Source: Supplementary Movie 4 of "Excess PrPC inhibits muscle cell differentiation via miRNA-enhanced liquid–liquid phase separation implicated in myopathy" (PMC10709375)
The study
The authors examine the cellular prion protein (PrPC) in skeletal muscle cells, its relation to certain microRNAs, and how both bear on muscle cell differentiation and autophagy. They use patient muscle sections, purified protein and the mouse myoblast line C2C12.

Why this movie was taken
It belongs to a set of live-cell films of fluorescent protein and microRNA together; companion films use cells expressing mCherry alone as the control. Here, living C2C12 cells stably express wild-type mouse PrPC joined to mCherry (red) and were transfected with miR-214-3p carrying the green dye FAM (10 µM); imaging began about 30 min later. Zeiss LSM 880 Airyscan confocal, 63x oil objective, 561 and 488 nm excitation. Three panels show the same field: left red, middle green, right merge (red and green overlap looks yellow). White arrows were added by the authors; the caption does not explain them. The printed clock runs from 0 to about 4 min 37 s; scale bar 5 µm. There is no nuclear or membrane marker.

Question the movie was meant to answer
How are PrPC-mCherry and miR-214-3p distributed in a living myoblast, relative to each other and over time?

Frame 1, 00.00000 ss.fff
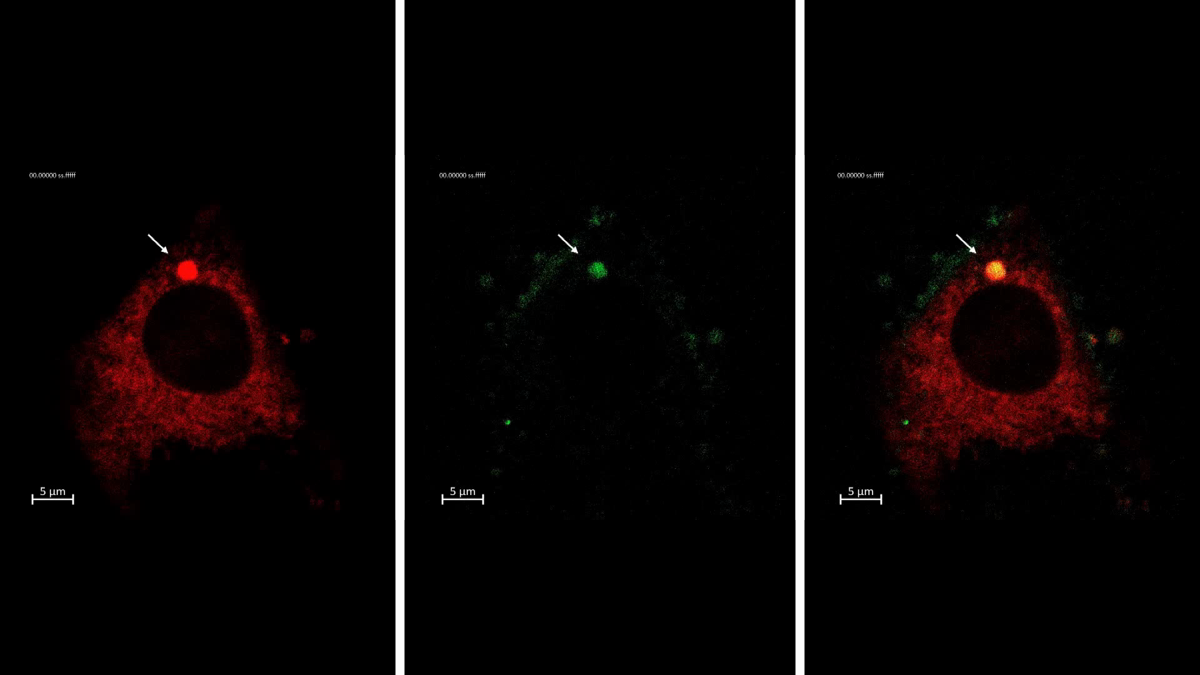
This is a living C2C12 myoblast, a muscle precursor that can leave the cell cycle and fuse into myotubes, and it carries two tagged molecules. PrPC is normally a GPI-anchored glycoprotein that passes through the ER and Golgi to the cell surface and is recycled or degraded through endosomes and lysosomes. A microRNA such as miR-214-3p normally works in the cytosol, loaded on Argonaute to silence mRNAs. The film asks whether the two meet in the same place, and whether that association lasts.

At the start, PrPC-mCherry fills the cytoplasm with a grainy texture and is largely excluded from the nucleus, the dark oval about 13 µm long. It shows no clear surface rim, so much of this pool is probably in the ER or cytosol. PrPC is also concentrated in one round body beside the nucleus, about 2.5 µm wide although its saturated signal exaggerates the width; FAM-miR-214-3p is enriched there too, brightest at the centre rather than in a shell. Elsewhere the microRNA is sparse: it lies in faint patches along the cell margin, probably transfection complexes at the surface or being taken up, in a small spot without matching PrPC just inside the lower left edge, and with PrPC in a dim particle beside the right margin.

The shared body could be a protein–RNA condensate, an endolysosome or autophagic vacuole, or an aggregate; its roundness alone cannot decide. PrP phase-separates in the test tube through its disordered N-terminal domain (PMC8254114), which makes a condensate plausible. FAM dims in acid, which weakly disfavours a strongly acidic lumen.

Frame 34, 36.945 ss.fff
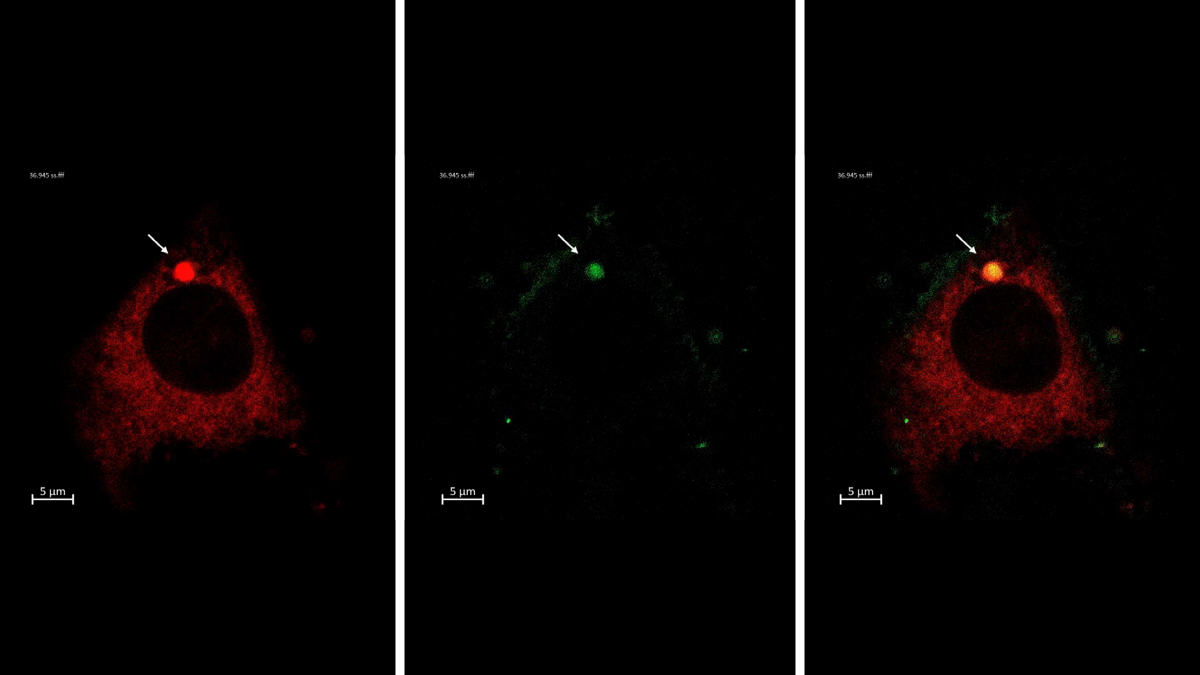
The myoblast keeps PrPC and miR-214-3p together in the perinuclear body for these 37 s. Both stay enriched there while the body shifts only about 0.4 µm and remains round, so this is a lasting shared compartment or assembly rather than a chance crossing. Neither signal visibly drains into the cytoplasm, but that does not reveal whether molecules exchange, so condensate, vacuole and aggregate all remain possible.

A second, much smaller particle carrying both molecules is mobile. It brightens beside the cell margin by about 5 s, where it overlaps the dim dual-labelled particle there but separates again without merging. It wanders roughly 4 µm over the next 10 s, is back beside the margin at 21 s, and is gone by 26 s, most likely out of the focal plane. Its changing direction and position just outside the visible cytoplasm suit a drifting extracellular particle or a vesicle in a thin, unseen process. Another small spot with both signals sits off the lower right margin; it is clear by 16 s, fluctuates and is brightest at the end, as a particle moving in and out of focus would be. The microRNA-only spot inside the opposite edge stays put.

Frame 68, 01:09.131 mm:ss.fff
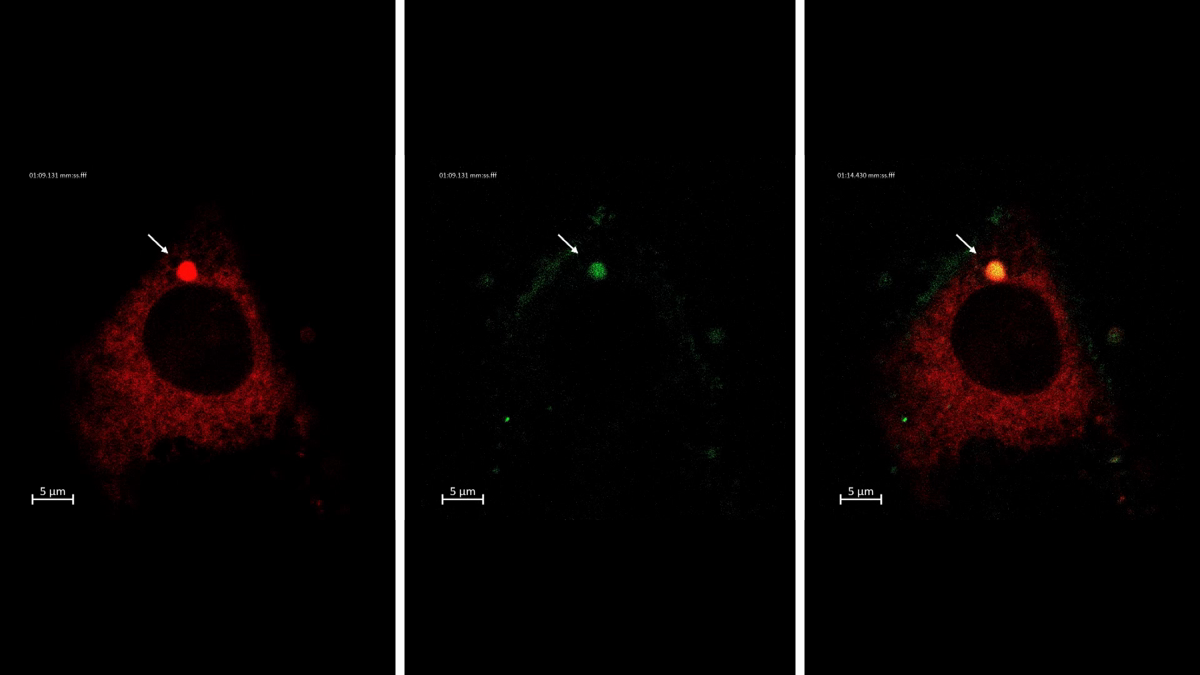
The myoblast still holds PrPC and miR-214-3p together in the perinuclear body, which stays round, keeps both signals and moves only about 0.3 µm. A freely floating sphere this large would wander further in half a minute, so crowded cytoplasm or cytoskeleton probably confines it beside the nucleus. That would apply equally to a condensate, vacuole or aggregate. The rest of the cytoplasm gains no general FAM haze, so no release from the body is evident.

The small dual-labelled particle off the lower right margin is brightest at about 43 s, dims sharply by 48 s, then returns intermittently, fairly clearly at 53 s and 1:09. PrPC and FAM rise and fall together, which suggests one particle passing through the focal plane rather than repeated assembly and dissolution. A dim dual-labelled particle beside the right margin and the bright microRNA-only spot inside the left edge hardly move, suggesting attachment or confinement.

From about 43 s a second, fainter microRNA-only spot is visible in the cytoplasm, about 5 µm further in than the bright one, with no distinct PrPC spot. It could be an endosome carrying transfection complex. PrPC and the microRNA therefore do not always travel together.

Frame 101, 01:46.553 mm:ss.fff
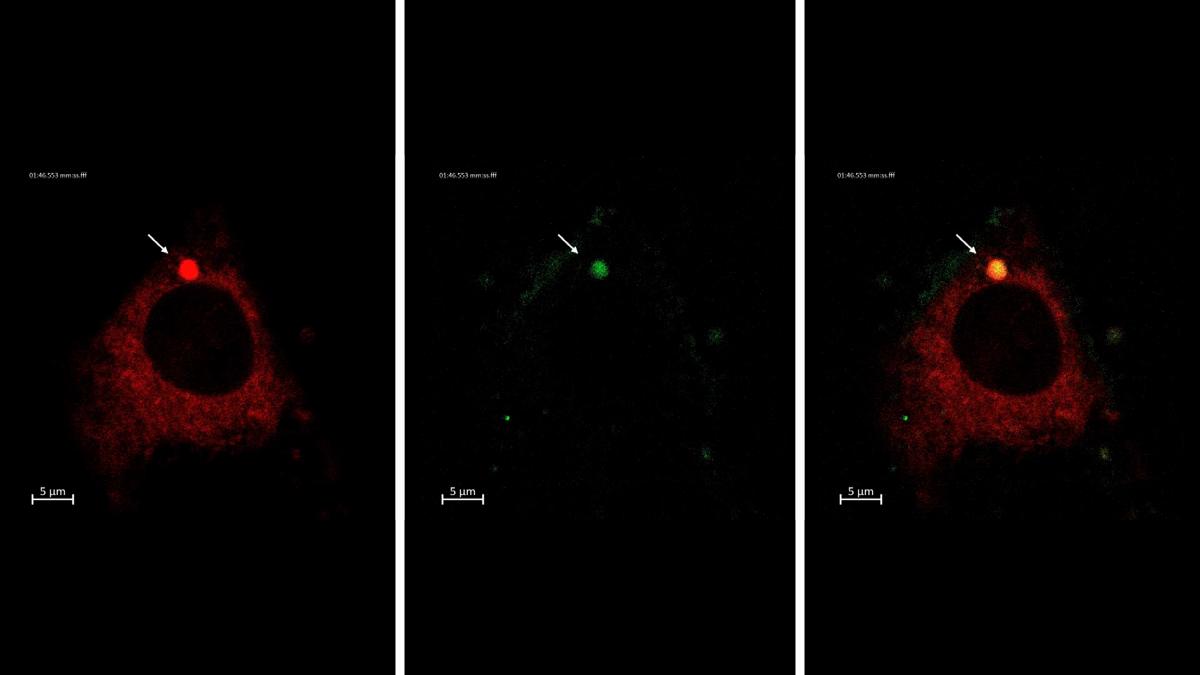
The myoblast keeps its main PrPC–miR-214-3p assembly intact for a further 37 s. The perinuclear body stays nearly round, with both molecules enriched, no loss of FAM and a net shift of only about 0.2–0.3 µm, and neither the cytoplasm nor the nucleus gains FAM overall. The association is therefore stable on this timescale, but exchange of molecules remains untested.

A new particle carrying both signals is present at 1:25, roughly 10 µm outside the visible cytoplasm, and is absent at 1:14 and 1:30. So brief an appearance, so far from the cell, strengthens the case that some small dual-labelled particles drift in the medium. Such a particle could be a vesicle or cell debris that has bound transfection complex; autofluorescent debris would also show in both channels.

At the lower right corner of the cell, a PrPC spot without clear miR-214-3p is distinct by 1:20 and moves outward about 2 µm by 1:47, perhaps as a vesicle in a thin process. Just beyond it, the small dual-labelled particle keeps both signals. The microRNA-only spots on the opposite side remain, about 5 µm apart. Each molecule thus also has a pool without the other, so co-enrichment is selective for certain structures.

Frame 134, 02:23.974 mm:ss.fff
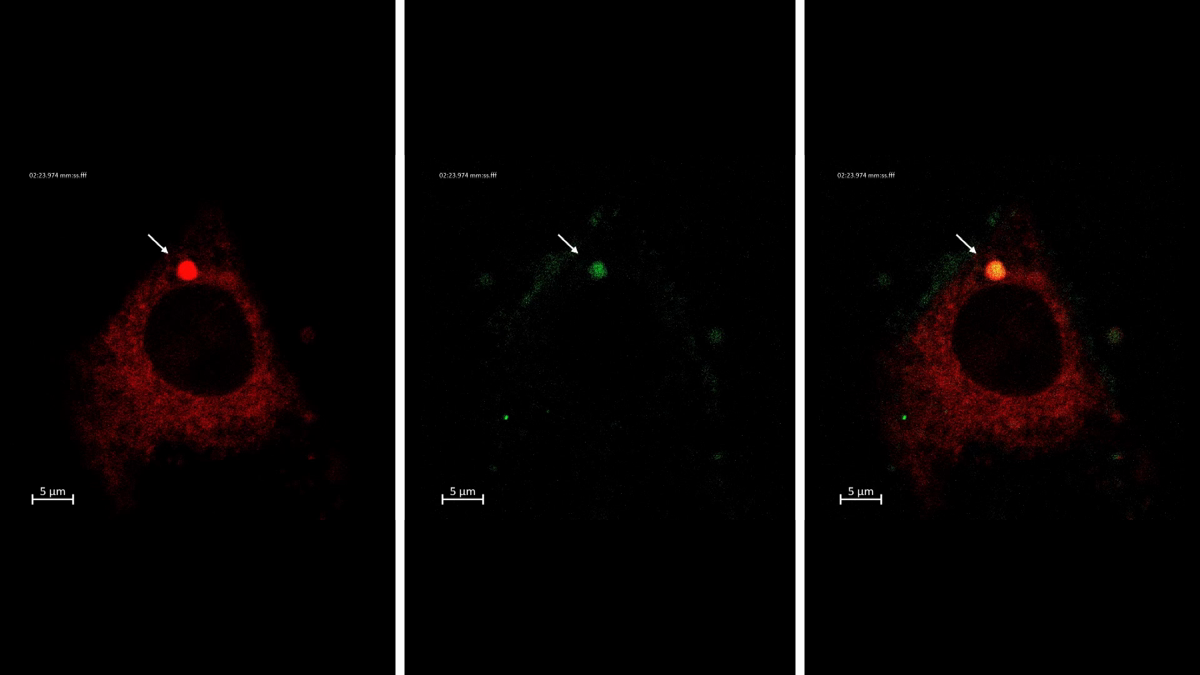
The myoblast still keeps PrPC-mCherry and FAM-miR-214-3p together in the perinuclear body, now for 2 min 24 s. The body has shifted only about 0.2 µm and remains round. Its FAM is about a sixth weaker at the end, most of the loss coming late; cytoplasmic PrPC-mCherry is also fading smoothly across the cell, so bleaching or a small focus change could account for it and it is not evidence of release. PrPC in the body appears close to saturation, which would hide a modest loss or gain. mCherry keeps fluorescing in lysosomes and can be cut from its fusion partner there (PMC3931630), so a degradative compartment could also keep a bright tag after PrPC is cleaved.

Off the lower right margin, the dual-labelled spot dims and returns, ending about 1.4 µm farther from the cell. It may be one particle crossing the focal plane or several. The PrPC spot at the cell corner above it lies near the outer end of its path and still has no clear miR-214-3p. The dual-labelled particle at the right margin and the bright microRNA-only spot opposite remain nearly fixed, and the fainter microRNA-only spot stays 4.5–5 µm from the bright one.

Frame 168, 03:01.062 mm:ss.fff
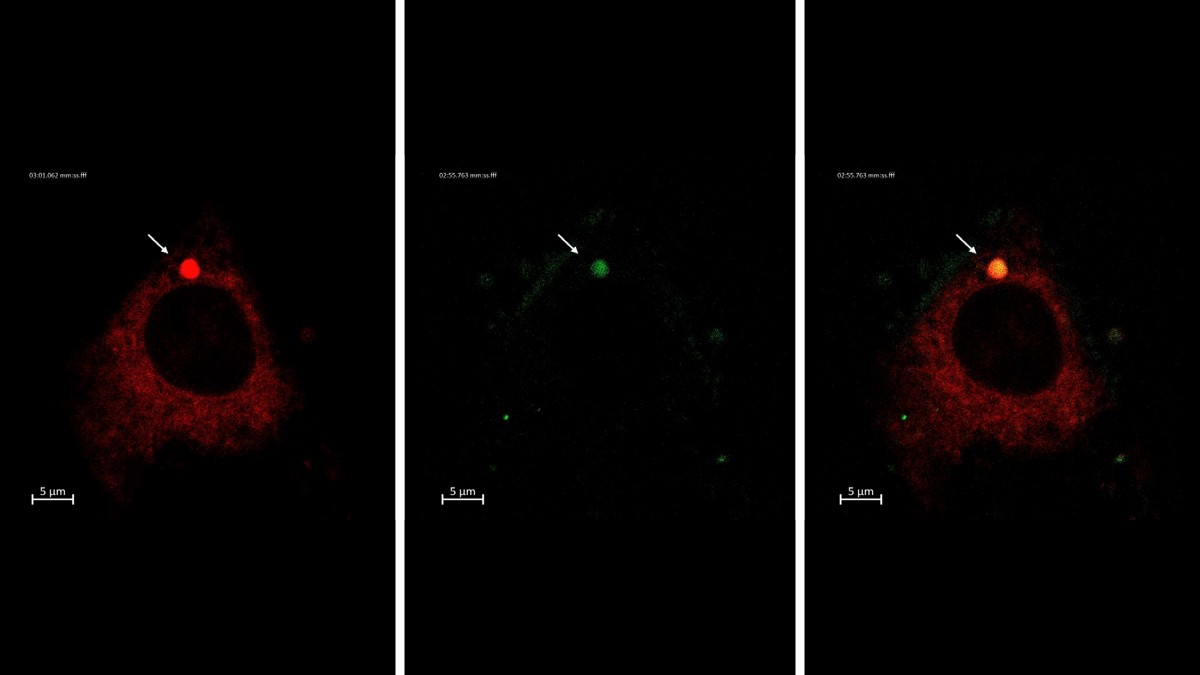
The myoblast keeps PrPC and miR-214-3p together in the perinuclear body, which has shifted only about 0.3 µm and remains round. Its FAM stays level here, which argues against steady microRNA release.

The PrPC spot without clear miR-214-3p moves inward from the lower right corner, about 4 µm between 2:24 and 2:40, before merging into the cytoplasmic background. It crept outward along much the same line earlier, and now covers about 2–3 µm in its fastest 5 s. Movement in both directions at this speed suits a vesicle carried by motors, although retraction of a thin process would look similar.

On the opposite side, the fainter microRNA-only spot starts to move toward the bright one after about 2:45, closing the gap from about 5 to 3 µm by 3:01, again without a PrPC spot. The two molecules thus move in separate carriers.

Outside the cell, more than 10 µm from its visible edge, a particle carrying both signals appears at 2:45, shifts about 2 µm and brightens by 2:50, and is gone by 2:56. Free diffusion through the focal plane would explain this. The nearer dual-labelled spot off the lower margin brightens in FAM but stays nearly in place until it dims at 3:01.

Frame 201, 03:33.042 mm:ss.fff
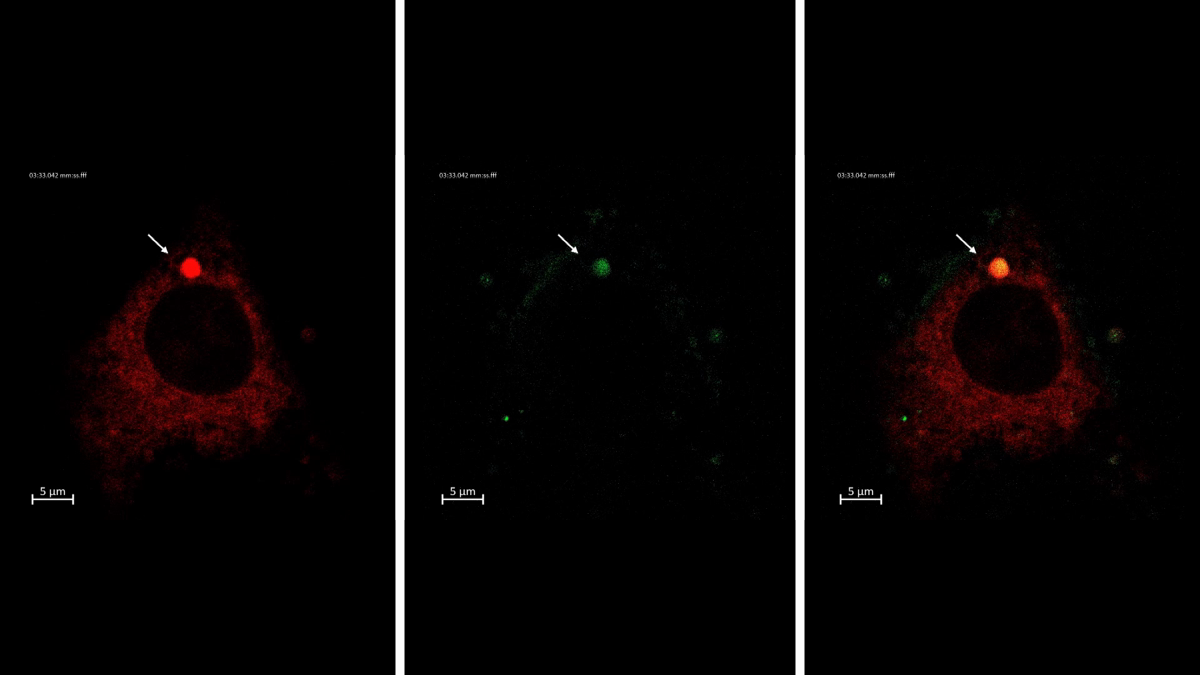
The myoblast keeps PrPC and miR-214-3p together in the perinuclear body, which remains round, has shifted only about 0.2 µm and sheds no visible fragments. Its FAM falls by about a seventh, mostly between 3:01 and 3:12, with no general rise in the cytoplasm or nucleus. Bleaching or a small focus change explains this at least as well as microRNA release.

The fainter microRNA-only spot continues toward the bright, nearly fixed one, closing from about 3 to 2 µm, most of it by 3:07, and then slows. From 3:28 another small FAM spot is visible within PrPC-rich cytoplasm near the lower right corner. Its origin is unseen; it may have moved into focus.

The small dual-labelled spot off the lower right margin dims at 3:01, is bright again by 3:12, stays visible through 3:28 and has weakened at 3:33, in about the same place. PrPC and FAM weaken together at the end, which suggests a tethered particle bobbing through the focal plane rather than microRNA leaving PrPC.

The fixed particle at the right margin shows a ring with a bright centre in both channels. It could be a vesicle with both molecules near its membrane, but a FAM particle left of the cell has the same pattern, so defocus is the likelier cause.

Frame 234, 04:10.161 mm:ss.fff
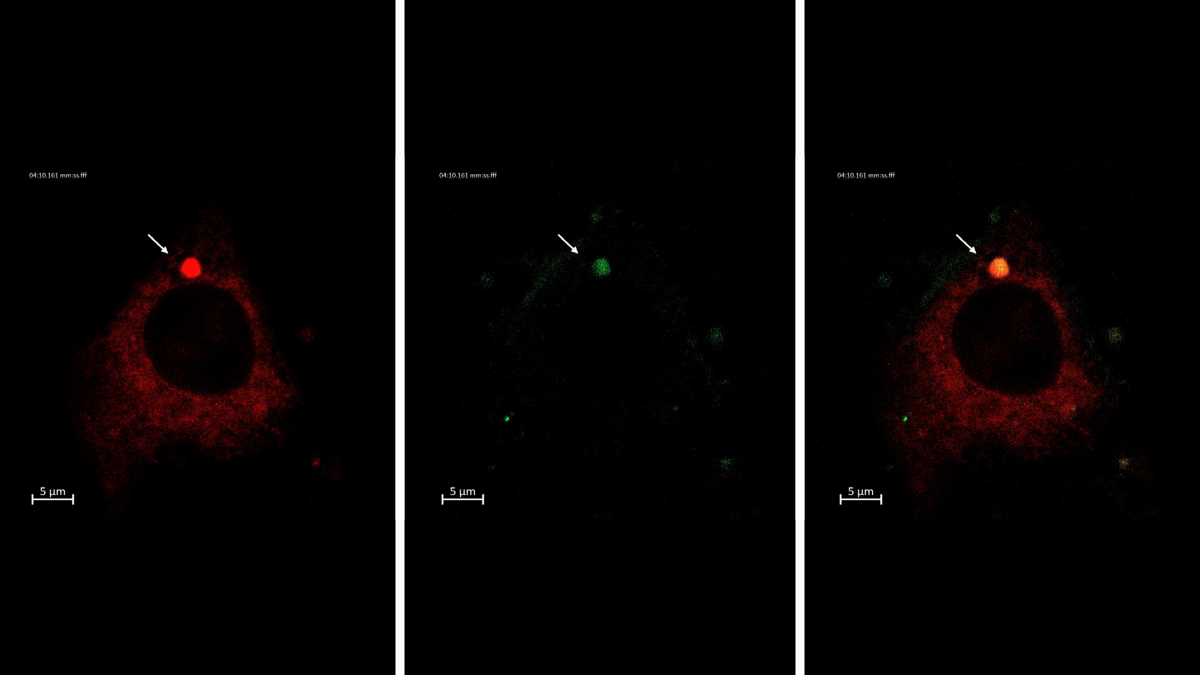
The myoblast keeps PrPC and miR-214-3p together in the perinuclear body for another 37 s. The body stays round and essentially in place, and its FAM is level, so the drop before 3:12 was a step and not a continuous leak of microRNA. Neither the cytoplasm nor the nucleus gains FAM overall, although the small FAM spot in the lower right cytoplasm persists.

On the opposite side, the fainter microRNA-only spot closes from about 2 to 1 µm and by 4:00–4:10 lies against the bright one. The two carriers are meeting near the cell edge without a matching PrPC spot.

The small dual-labelled particle beyond the lower right margin regains both signals by 3:43, then fluctuates, ending about 1.4 µm farther from the cell. This fits a loosely tethered or confined particle moving through the focal plane, although replacement by a second particle is possible. The signals do not track exactly: around 3:54 PrPC is faint while FAM remains clear, and by 4:10 PrPC is compact while FAM is weaker and more diffuse. The two molecules may occupy different parts of a turning particle, but weak signal or a focus offset between channels could do the same.

The right-margin particle stays put.

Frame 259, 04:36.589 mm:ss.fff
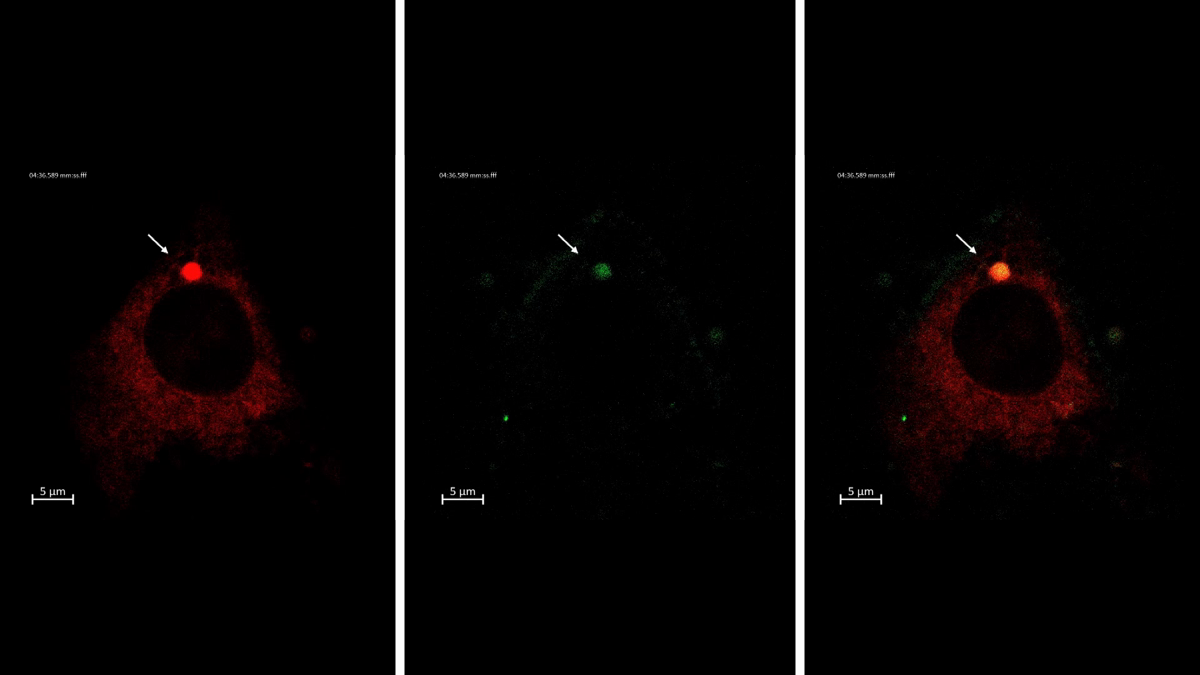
The myoblast ends the film with PrPC and miR-214-3p still together in the perinuclear body after about 4 min 37 s. Between 4:21 and 4:26 the body shifts about 0.4 µm toward the nucleus, which stays in place, then rests almost against the nuclear edge. Its FAM falls by about a quarter at exactly that step and only partly recovers, which suggests that the body also moved out of the focal plane. Cytoskeletal tugging or cytoplasmic flow could do this, and it is not clear transport. Neither cytoplasm nor nucleus gains FAM overall, so release remains unsupported.

The fainter microRNA-only spot becomes indistinguishable from the bright one between 4:26 and 4:37, and the bright spot then holds roughly the summed FAM of both. The two carriers have fused or lie on top of each other, and PrPC does not mark the site.

The particle beyond the lower right margin is weak in PrPC at 4:15–4:21, regains PrPC by 4:26 and keeps it, while its FAM is clear at 4:31 and faint at the end, as expected for an object moving through the focal plane. The ring-like dual-labelled particle remains.

The film thus shows lasting, selective co-enrichment. It cannot show direct binding or the body's identity: photobleaching recovery and organelle markers would be needed.

